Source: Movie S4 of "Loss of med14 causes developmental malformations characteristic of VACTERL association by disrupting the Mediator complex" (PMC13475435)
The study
The authors made a zebrafish line, med14Δ17, with a 17-bp CRISPR/Cas9 deletion that introduces a premature stop codon in med14. They examine how several organs form and work in it, and test human MED14 (hMED14) versions by injecting mRNA into mutant embryos.

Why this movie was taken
It is one of three matching movies of gut excretion in med14 mutants given different mRNAs (GFP control, wild-type hMED14, or the variant hMED14-I550V). This one is a mutant expressing wild-type hMED14; for rescue experiments, 80 pg mRNA was injected at the one- or two-cell stage. For the excretion assay, rhodamine dextran (red) was injected into the anterior gut at about 112 hpf and live fluorescence imaged about 8 h later (about 120 hpf, 5 dpf), an age when the normal gut begins to excrete waste through the cloaca, its external opening. Red shows the dye; grey shows the body. Single panel. Scale bar 50 µm. No clock; frame interval not given.

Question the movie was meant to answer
What happens to the dye in the gut of this embryo, and does any leave the body?

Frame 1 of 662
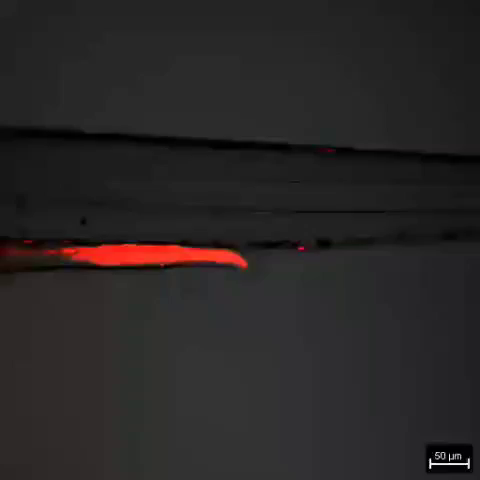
The hindgut of this larva is loaded with waste but has not released it. Its lumen is a tube of epithelium wrapped in smooth muscle and enteric neurons, ending at the cloaca on the ventral body wall. In wild-type larvae of about this age, waves of muscle contraction push contents tailward, and expulsion requires both that propulsion and an open outlet.

MED14 is the backbone subunit of Mediator, which links transcription factors to RNA polymerase II, so its loss could impair the building of gut epithelium, muscle, nerves or the outlet. This mutant received wild-type human MED14 mRNA as an early embryo, and the movie tests whether its gut can excrete. Rhodamine dextran marks the luminal contents, since dextran is a large sugar polymer that an intact epithelium should largely retain.

In the roughly 8 h since injection, the dye has travelled from the anterior gut, so the lumen is continuous at least this far. It distends the hindgut, thins to a thread anteriorly, and tapers into a ventrally curved tip, probably the cloacal canal. No plume lies in the water beyond that tip. One frame cannot say whether the outlet is sealed or simply closed between contractions.

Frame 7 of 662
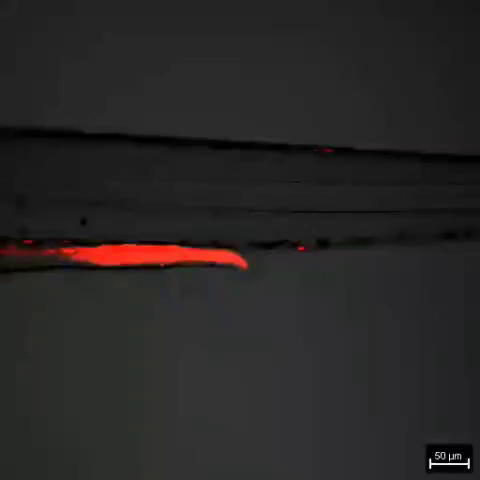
The hindgut is holding its contents at rest: over these six frames the dextran column keeps the same width, the same thin anterior thread and the same curved tip at the presumed cloacal canal. No contraction ring indents the column and no dye moves tailward or passes the tip, so neither propulsion nor expulsion occurred in this interval. The faint tint in the water below the trunk disappears in one step, with no connection to the outlet, so it is an image-encoding effect and not released dye.

Stillness this brief says little about whether the gut works. In wild-type larvae, gut contractions come in waves separated by quiet periods, and the outlet probably stays closed between expulsions. A resting gut, a gut with weak muscle or nerve drive, and a blocked outlet would all look like this until a wave arrives.

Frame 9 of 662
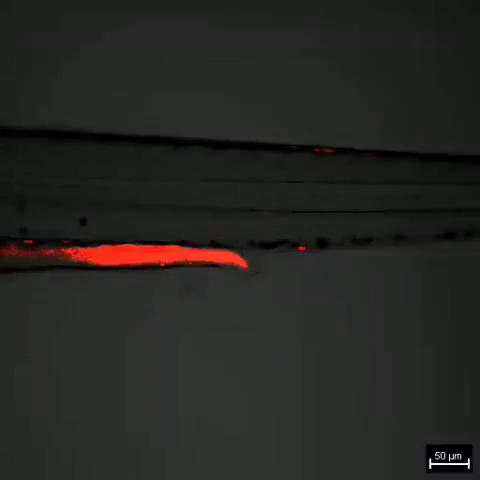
The hindgut is still at rest and still holding its load. The dextran column keeps its width, no contraction ring indents it, and its curved tip ends in the same place with no dye in the water beyond. Neither propulsion nor expulsion has begun, and two frames are too few to tell a quiet gut from a blocked one.

The sharper image refines one earlier reading: the dye ahead of the column is a sparse, speckled zone rather than a clean thread. This is probably thin residue left as the bulk moved tailward. Some could also be dextran taken up by lysosome-rich enterocytes, which in wild-type larvae sit in the posterior mid-intestine and swallow luminal contents, but weak signal could look just as grainy.

The bright specks along the back and behind the vent stay fixed to the body, so they are not expelled dye; they are probably pigment cells or stray dye on the skin.

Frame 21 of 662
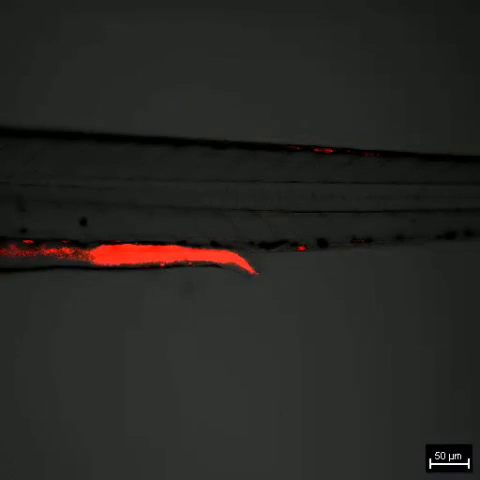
The hindgut has begun to squeeze its load tailward, and the dye has run on into the last stretch of the outlet. Behind the column, dense dye clears and the rear edge becomes blunt, moving about 12 µm tailward in one step around frame 15 and about 5 µm more by the end. The image had already sharpened and the rest of the body does not change at that step, so this is probably a real narrowing of the gut there, as expected if circular muscle contracts behind the load. The wall itself is not resolved.

The dextran tip stays fixed until after that shift, then advances about 10 µm and narrows to a point, almost reaching the faint fold beyond its earlier position. That order, rear first and tip second, fits propulsion from behind, perhaps with relaxation of the outlet. The trunk stays still, so body movement is an unlikely driver.

The fold is probably the end of the cloacal canal, so the earlier tip lay short of the opening. The terminal canal therefore admits contents, arguing against a block at the old tip. No dye has clearly entered the water, so expulsion is not yet shown.

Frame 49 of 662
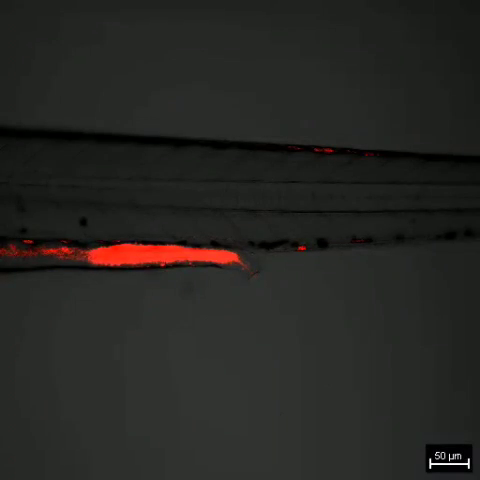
The hindgut has taken most of its load back from the outlet instead of completing an expulsion. The dextran first runs about 7 µm further to the canal's end, where its tip frays and holds for a few frames. It then drains from the curved canal in successive steps through the second half of the interval. By the end its front lies about 25-30 µm behind that furthest point as a blunt face, with a thin residue left in the canal and at its end.

The canal walls probably closed and squeezed the dye headward, or the pressure behind it eased. The rear of the column holds its place to within a few micrometres, and the dye-poor gap just ahead of it persists, so the squeeze there seems to have outlasted the withdrawal. In wild-type larvae of 4-7 days, gut contractions run headward as well as tailward (PMC7859111).

A small release could also have emptied the canal if it diluted quickly, but no plume appears in the water. The canal can thus fill and empty, and its residue supports reading the fold as its end; whether it opens outward remains unshown.

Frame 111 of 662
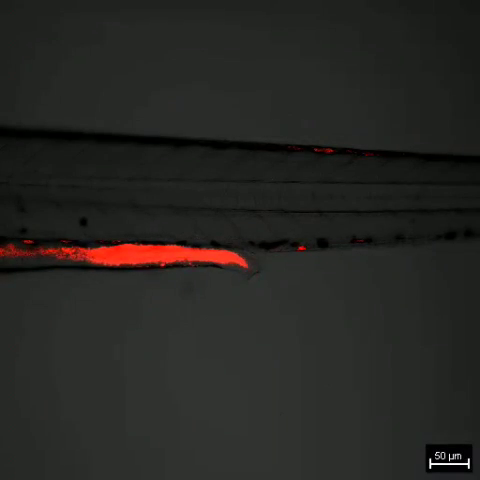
The hindgut is moving its load back and forth at the outlet in partial strokes, with no visible expulsion. The dextran front first retreats a little further, to about 30 µm short of the canal's end. It then advances to within about 15 µm of the end, draws back to about 25 µm short, and at the close advances again to a tapered tip about 15 µm short. Neither advance reaches the end. Repeated strokes make recurrent contraction and relaxation of the hindgut or canal wall more likely than one passive drop in pressure. The trunk stays still throughout, so body movement is an unlikely driver.

The main column keeps nearly the same length and width, so most of its contents are being retained. The dye-poor gap ahead of it slowly fills with speckled dye, as expected when the earlier squeeze there relaxes. From about midway the sparse dye at the headward limit of the visible gut also becomes denser, either arriving from the anterior gut or carried back by reflux.

The residue at the canal's end has faded. It may have been drawn back or washed out in a small amount, but no dye appears in the water, so an open outlet is still unproven.

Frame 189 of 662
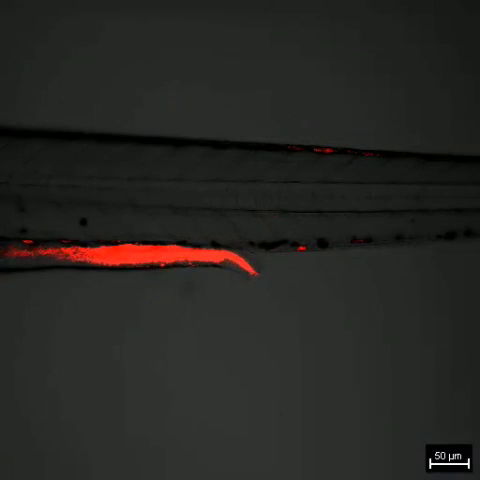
The hindgut has gone through another withdraw-and-refill cycle, ending with its outlet canal filled to the far end, as in the first push. The dextran first edges tailward, then retreats to a blunt face roughly 35 µm short of the canal's end, leaving a speckled trail in the curved canal. It returns gradually, then covers the last 20 µm or so in a faster final step. This pace suggests that pressure builds behind the load before the canal yields, probably through wall relaxation; the wall's own activity is not visible.

The rear of the dense column now reaches about 20 µm farther headward, while dye farther forward looks sparser. Some anterior residue may have been swept tailward into the column, with backflow adding to the mixing.

The tip frays slightly at the canal's end, but no dye separates from it into the water. The rescued mutant's hindgut therefore moves its contents repeatedly, while expulsion remains unshown.

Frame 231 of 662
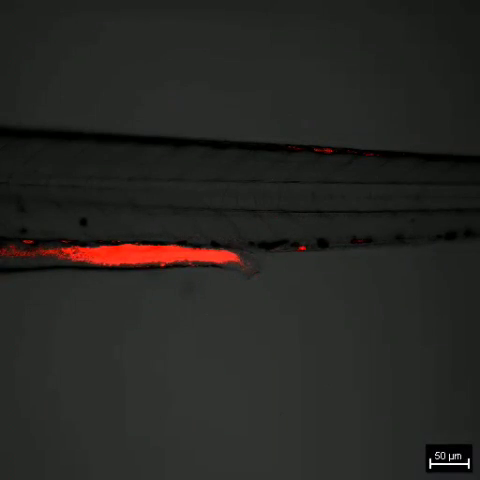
The hindgut has again emptied its outlet canal without a visible expulsion. Dextran holds at the canal's end for the first part of the interval, then the stream thins just inside the end while a small patch stays beyond the thinning. Soon after, most of the canal drains in a quick step, and the dense front settles as a blunt face about 30 µm short of the end and stays there.

Because the thinning begins near the opening, the canal wall probably closes from its far end and squeezes the contents headward. A drop in pressure behind the load could do the same, and the wall itself is not resolved. The trunk stays still, and the main column keeps nearly the same length and width, so most of the load is retained.

A faint, forked residue remains at the canal's end, perhaps lining the lips of the opening. It stays attached and no plume enters the water, so release is still unproven.

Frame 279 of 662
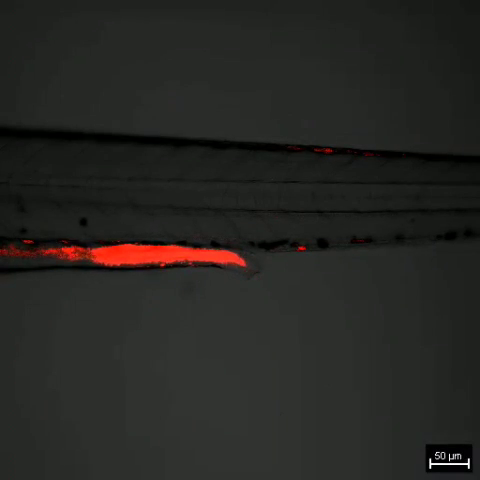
The hindgut is now gathering its load from behind, while the outlet admits only small advances. The rear of the dense dextran column fluctuates, then shifts tailward in a faster step late in the interval, ending about 30 µm farther back with a blunter edge. The dye ahead of it narrows abruptly into a brighter, speckled stream. Circular muscle probably constricts the lumen there and pushes contents toward the cloaca, although the wall is not resolved and clearing or thinning of the dye at that edge could look similar.

The front nudges into the canal, slips back, then advances again just after the rear shifts, stopping nearly 20 µm short of the canal's end. That order fits propulsion from behind meeting resistance at the outlet. The dense column is shorter but not clearly wider, so its contents may be packed more tightly or partly displaced headward; saturated signal prevents a volume estimate. No dye appears in the water, so expulsion remains unshown.

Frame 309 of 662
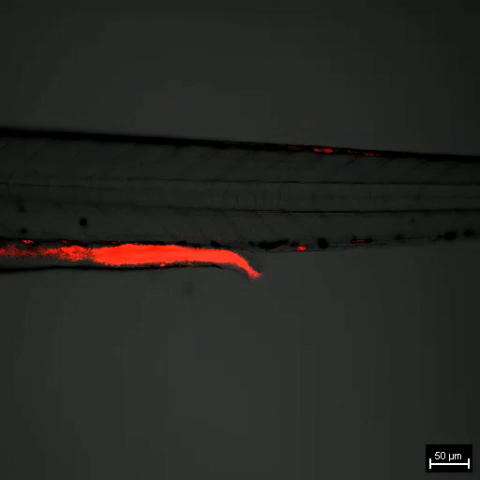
The hindgut has filled its outlet canal to the end again. The dextran front advances about 20 µm in a run of small, similar steps spread over the whole interval, unlike the sudden final run that ended the previous filling. Steady filling fits a sustained squeeze meeting a slowly yielding canal.

The blunt rear edge of the column stays nearly in place, but the headward end of the column becomes about 1 µm or slightly more narrower while the canal fills. The gut there is probably still contracting after its earlier squeeze, and the volume lost is similar to the small volume gained by the canal. Relaxation of the canal probably lets that volume in; the wall is not resolved.

Once at the end, the dye passes a narrow neck and spreads into a short, frayed fan that brightens until the interval closes. The fan matches the forked residue left earlier, which fits dextran spreading between the folds or lips of the opening. It stays attached, and no plume or detached dye appears in the water, so the contents have reached the presumed exit but release is still unshown.

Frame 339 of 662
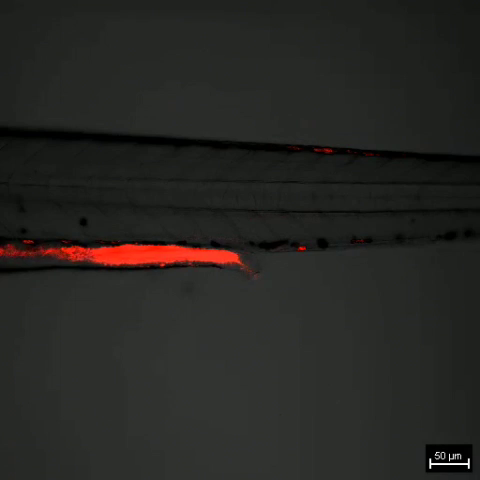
The hindgut has emptied its outlet canal once more, with no visible expulsion. Dextran holds at the canal's end for about the first four fifths of the interval, with only slight flicker in the frayed fan. The canal then drains within the last six frames or so, and the dense front retreats nearly 30 µm to a blunt face near the canal's entrance. Filling was slower and stepwise, so this quick clearance fits active closure of the canal wall pushing contents headward better than slow passive leakage back, though a sudden fall in hindgut pressure is also possible.

The main column and its rear edge barely change. The sparse dye at the headward limit of the visible gut becomes denser during this hold. It may have been carried headward by reflux or may have arrived from the anterior gut; its path cannot be followed.

A thin trail and forked residue again mark the canal and its presumed lips. With no detached dye in the water, most of the load is clearly retained, but a small, quickly diluted loss cannot be excluded.

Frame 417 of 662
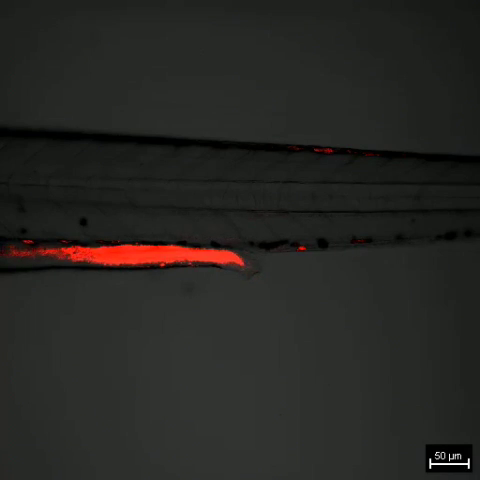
The hindgut is still probing its outlet, but with smaller strokes that stop short of the canal's end. The withdrawal first continues, taking the dextran front about 10 µm further back, to more than 30 µm short of the end. The front then advances about 20 µm to a tapered tip partway into the curved canal, retreats to a blunt face, and starts forward again, ending roughly 20 µm from the canal's end. The trunk stays still and the dense column keeps nearly the same shape, so these strokes probably reflect small contractions and relaxations near the outlet, with the far canal held closed. Weaker pressure from behind could also explain the short reach.

The trail and forked residue have faded, leaving a pale, flared edge at the body wall. This supports reading the fork as dye lining the lips of the opening. The residue may have been drawn back or washed away in trace amounts, but no dye is seen in the water, so the bulk is retained and release remains unshown.

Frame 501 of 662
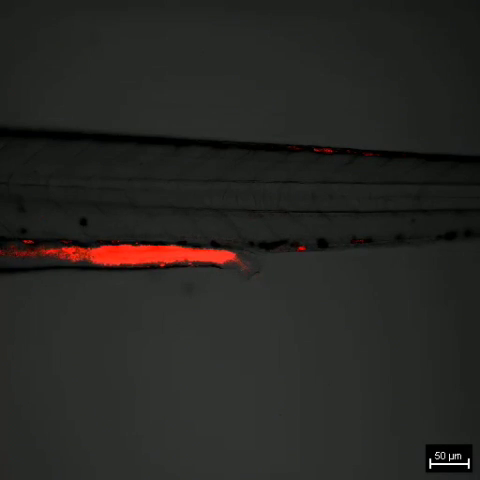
The hindgut has completed another full stroke, filling its outlet canal to the end and then taking the load back. Before the tip makes its run, sparse dye clears from the headward limit of the visible gut while the dye nearer the column becomes denser. That pattern fits a tailward sweep gathering contents onto the load, although no contraction ring is resolved. The dextran front hovers partway into the canal meanwhile, then quickly crosses the last 20 µm or so to the presumed lips. Filling therefore was not permanently weakened: the earlier short strokes probably reflected a temporarily closed far canal or lower pressure.

The tip then thins near the opening, and the canal drains to a blunt face about 30 µm short, leaving frayed residue.

Late in the withdrawal, the column's rear sharpens and lies about 20 µm farther tailward. An earlier rear shift preceded filling, but this one accompanies backflow, so such a shift need not drive the front outward at once. With both ends drawn in and no clear widening, some dye was probably displaced headward or packed tighter; a small loss is possible, but no plume appears in the water.

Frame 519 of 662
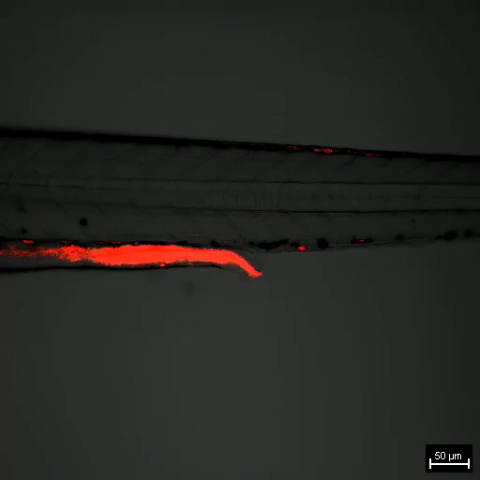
The hindgut has refilled its outlet canal in one uninterrupted stroke, the fastest so far. The dextran front creeps forward for about two thirds of the interval, then crosses most of the remaining distance to the presumed lips in about six frames, without the pause partway in that came before the last filling. The canal probably relaxed along its whole length while a fresh squeeze raised the pressure on the load.

The column supports that squeeze: as the front runs out, its headward third becomes roughly 1-2 µm narrower. The dye just ahead of the column's rear becomes denser in the same step, so the squeeze may displace contents both ways, headward as well as into the canal. The wall itself is not resolved.

The tip splays between the lips as an attached fan. No dye separates into the water, so the canal clearly still conducts contents, but expulsion remains unshown.

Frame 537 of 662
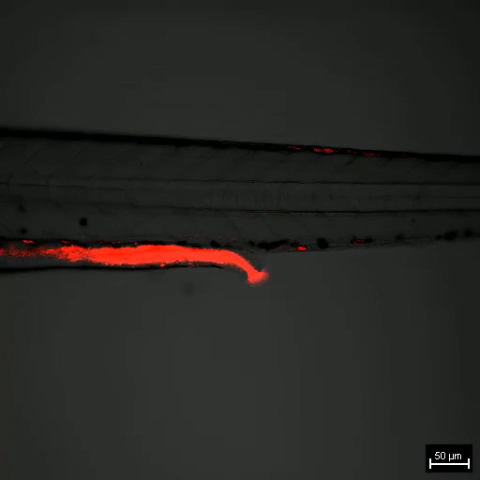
The hindgut is now pushing dextran harder against its outlet, producing the largest bulge at the opening so far. In the first third of the interval the small fan at the presumed lips swells into a cap clearly wider than the canal behind it, then grows more slowly, reaching roughly 10 µm farther than any earlier filling and about 15 µm beyond the fold at the body wall. The canal has probably relaxed and widened under pressure from behind, rather than letting just a thin film seep between the lips.

The main column supplies this dye. Its headward half goes on thinning, by about 2 µm at most, while its rear edge holds its place. If the gut is roughly round, the lost volume is similar to that of the new cap. Gut muscle is therefore probably squeezing the load along part of its length rather than shifting it as a plug.

The cap's outer edge is soft and hazy, so some dextran may be crossing into the water, but stretched or everted lips could look the same. The cap remains attached with no plume or detached clump, making this the strongest hint of an open outlet so far, not yet proof of expulsion.

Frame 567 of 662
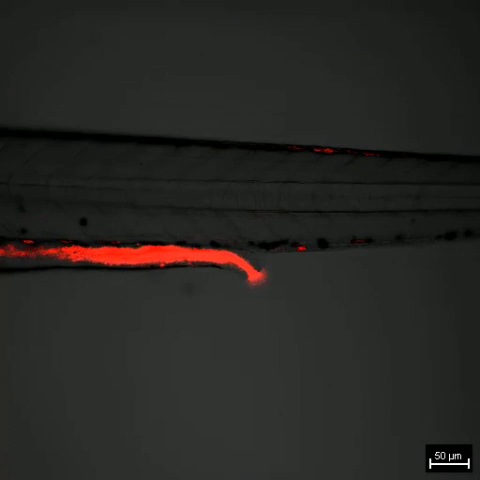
The hindgut is keeping its outlet canal filled, and dye is probably beginning to disperse from the cap at the presumed lips. The cap persists for the whole interval, unlike earlier visits that ended in withdrawal, so the canal probably remains relaxed or under pressure. Its dense part grows slightly for about the first third, then shrinks by about a sixth, while a soft haze spreads around its outer rim. The lips could be drawing part of it back, but the main column does not swell; its middle becomes about 1 µm thinner. Loss to the water therefore fits better, although no detached clump or plume appears.

About a third of the way through, the speckled dye ahead of the column becomes denser, most strongly at the headward limit of the visible gut. Backflow from the column could cause this, but strong signal that far forward fits dye arriving from the anterior gut equally well. Some of the column's lost dye may thus have moved headward, and most of the load is still retained.

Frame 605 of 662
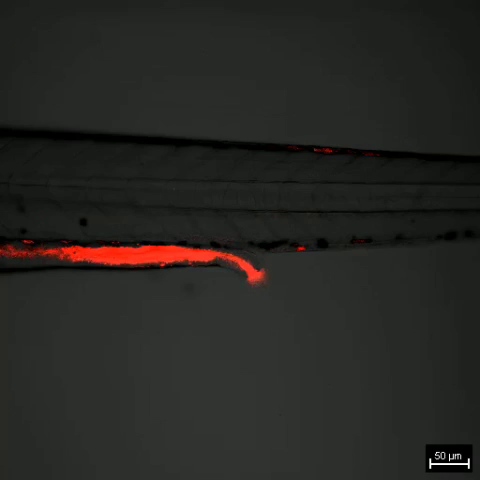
The hindgut has begun to pinch its dye column where the wide lumen joins the outlet canal, and the cap at the presumed lips swells as it does so. For most of the interval the canal stays full while the cap goes on shrinking, to about three quarters of its size at the start. In the last dozen frames or so, the stream at the canal's entrance narrows to roughly half its width, mainly from its ventral side. Over the same steps the cap regrows by about a third and reaches a few micrometres farther out.

Circular muscle probably constricts there, although the wall is not resolved. Falling pressure could also thin the stream, but it would not enlarge the cap. The earlier withdrawals where a starting point could be seen began near the opening and ended in backflow. Closure from the headward end, with the cap swelling ahead of it, instead suggests that the canal's contents are being driven outward.

A haze persists around the cap, but no detached dye is visible in the water. The main column barely changes, so this push carries only the small volume held in the canal.

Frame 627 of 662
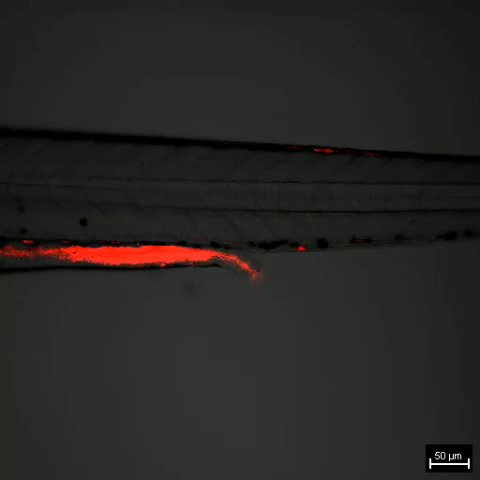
The hindgut is closing its outlet canal from the headward end and has probably expelled the canal's contents. The dye stream is thin first at the canal's entrance, then along the canal, and the cap at the presumed lips, which had swollen as the pinch began, shrinks last until only a dim remnant is left. Fine streaks remain, probably dextran caught between folds of the closing wall. This is the reverse of the earlier withdrawals whose start could be seen, and it fits a constriction travelling tailward.

The dye does not reappear inside. The column stays as thin as before and gains at neither end, so column and canal together outline about a sixth less dye than after earlier withdrawals, if the gut is roughly round. A little may have moved headward or out of the focal plane, and bright signal hides density changes within the column.

A faint haze lies in the water just beyond the lips as the cap collapses, as expected if dye leaves and dilutes. No detached clump or long plume is seen, so release of a small volume is likely rather than directly seen, and most of the load is still retained.

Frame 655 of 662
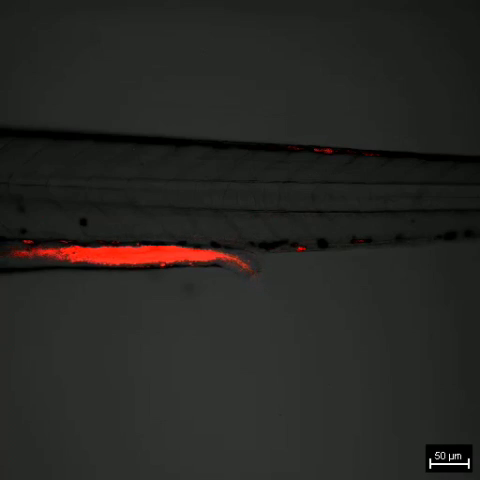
The hindgut has emptied the end of its outlet, and the remnant of the cap at the presumed lips has faded to a faint fringe. The haze in the water just beyond the lips disappears over the same interval, as expected if released dye is diluting. A tapered stream of dextran remains in the canal. Near the canal's entrance this stream becomes thicker again, so the earlier pinch there has eased, but it gains far too little dye to account for the lost cap. Release of a small volume therefore remains the better reading.

Farther forward, the gut appears to be gathering a new load. The sparse dye at the headward limit of the visible gut clears over about 15-20 µm late in the interval, while the dye between there and the column becomes denser and the column itself widens slightly. This fits a tailward sweep like the one seen before an earlier filling, although no contraction ring is resolved. The rear edge of the dense column stays put. The mRNA-treated mutant's gut thus still moves its contents and retains most of the load.

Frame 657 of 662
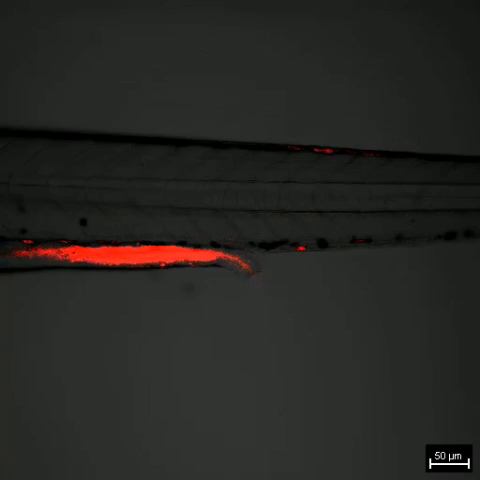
The hindgut is still clearing dextran from its outlet canal while the tailward gathering farther forward continues. Over these two frames the stream in the canal thins along its length, and the dense column now ends in a blunt ventral face with only a thin, speckled strand running on along the dorsal side. The thickening there noted at frame 655 was therefore brief. Renewed closure of the canal wall would explain the thinning, leaving dye trapped between its folds, although falling pressure behind the load could also do it.

The faint fringe at the presumed lips neither swells nor sheds dye, so nothing shows this small volume leaving the body; whether it slipped back into the column cannot be told against such bright signal. The sparse dye at the headward limit thins a little more, in keeping with the sweep already under way. The main load and its rear edge are unchanged, and bulk expulsion remains unseen.

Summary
The hindgut stores luminal waste, and its muscle and outlet must act together to expel it. In this med14 mutant given wild-type hMED14 mRNA, the gut wall itself is not resolved, so rhodamine dextran reveals its activity. With no clock, times are frame numbers; a new image appears only about every six frames, so faster events cannot be timed.

The hindgut rested at first. Dense dye cleared behind the load near frame 15, and by frame 21 the dextran was moving into the curved canal, probably the cloacal canal. It withdrew by about 49, and the strokes repeated. The canal filled to its end near frames 27-33, 195, 309-333, 460 and 519, with smaller strokes near 73, 127, 379 and 427. The trunk stayed still, so contraction and relaxation of the hindgut and canal probably drove the flow.

The last filling differed. From 519 the main column thinned by about 2 µm in its headward half while a cap of dye grew at the presumed lips, reaching about 15 µm beyond the body wall. Near 597-605 the canal pinched at its entrance and the cap swelled again. The canal then narrowed toward the opening, the cap collapsed by 627 and its haze was gone by 655. Most of the load was still inside at 657.

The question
Dextran reaches the cloacal opening repeatedly, and a small amount very probably leaves the body after frame 537. The column thinned as the cap grew, the cap swelled as the canal closed behind it, haze surrounded it in the water, and the lost dye did not return. Column and canal then outlined about a sixth less dye than after earlier withdrawals, assuming a round gut; a little of that may have moved headward or out of focus. No detached clump was seen and bulk expulsion did not occur.

The companion movies support this reading. In the wild-type larva, dye also fills and leaves the canal many times, forming similar attached caps with haze that soon fades, so the lack of a long plume does not argue against release. In the untreated mutant and the mutants given GFP or hMED14-I550V, the column stays almost still and no cap forms. Wild-type hMED14 thus appears to restore outlet function, but each movie shows one larva; counts from many are needed.

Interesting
First, the outlet fills and empties many times before the cap forms (frames 21-519). The wild-type larva cycles too, so this is probably normal outlet activity rather than poor coordination in a partly rescued gut. I am confident of the cycling, less so of its role. Calcium reporters in enteric neurons and smooth muscle, imaged at known intervals, would test it. In larval zebrafish, such reporters show waves spreading both tailward and headward from the oral side of a bolus (PMC8821699).

Second, emptying order may decide the outcome: thinning began near the opening in the withdrawals near 207 and 475, but at the canal's entrance from 597, when the cap swelled and was lost. Moderate confidence, from few events. Fast imaging of the labelled canal wall, with unsaturated dye, would show the direction of closure and the volume lost.

Third, each complete filling followed activity upstream: dye cleared behind the column near 15, 267 and 489, or swept tailward from the headward limit near 175-190 and 410-450. The smaller strokes lacked this. Upstream contraction may supply the pressure for a full stroke; moderate confidence. The speckled dye ahead of the column may also include dextran in lysosome-rich enterocytes, which take it up in wild-type larvae (PMC9464190); low confidence. Bead tracking would measure flow, and confocal imaging with a lysosome marker would test uptake.

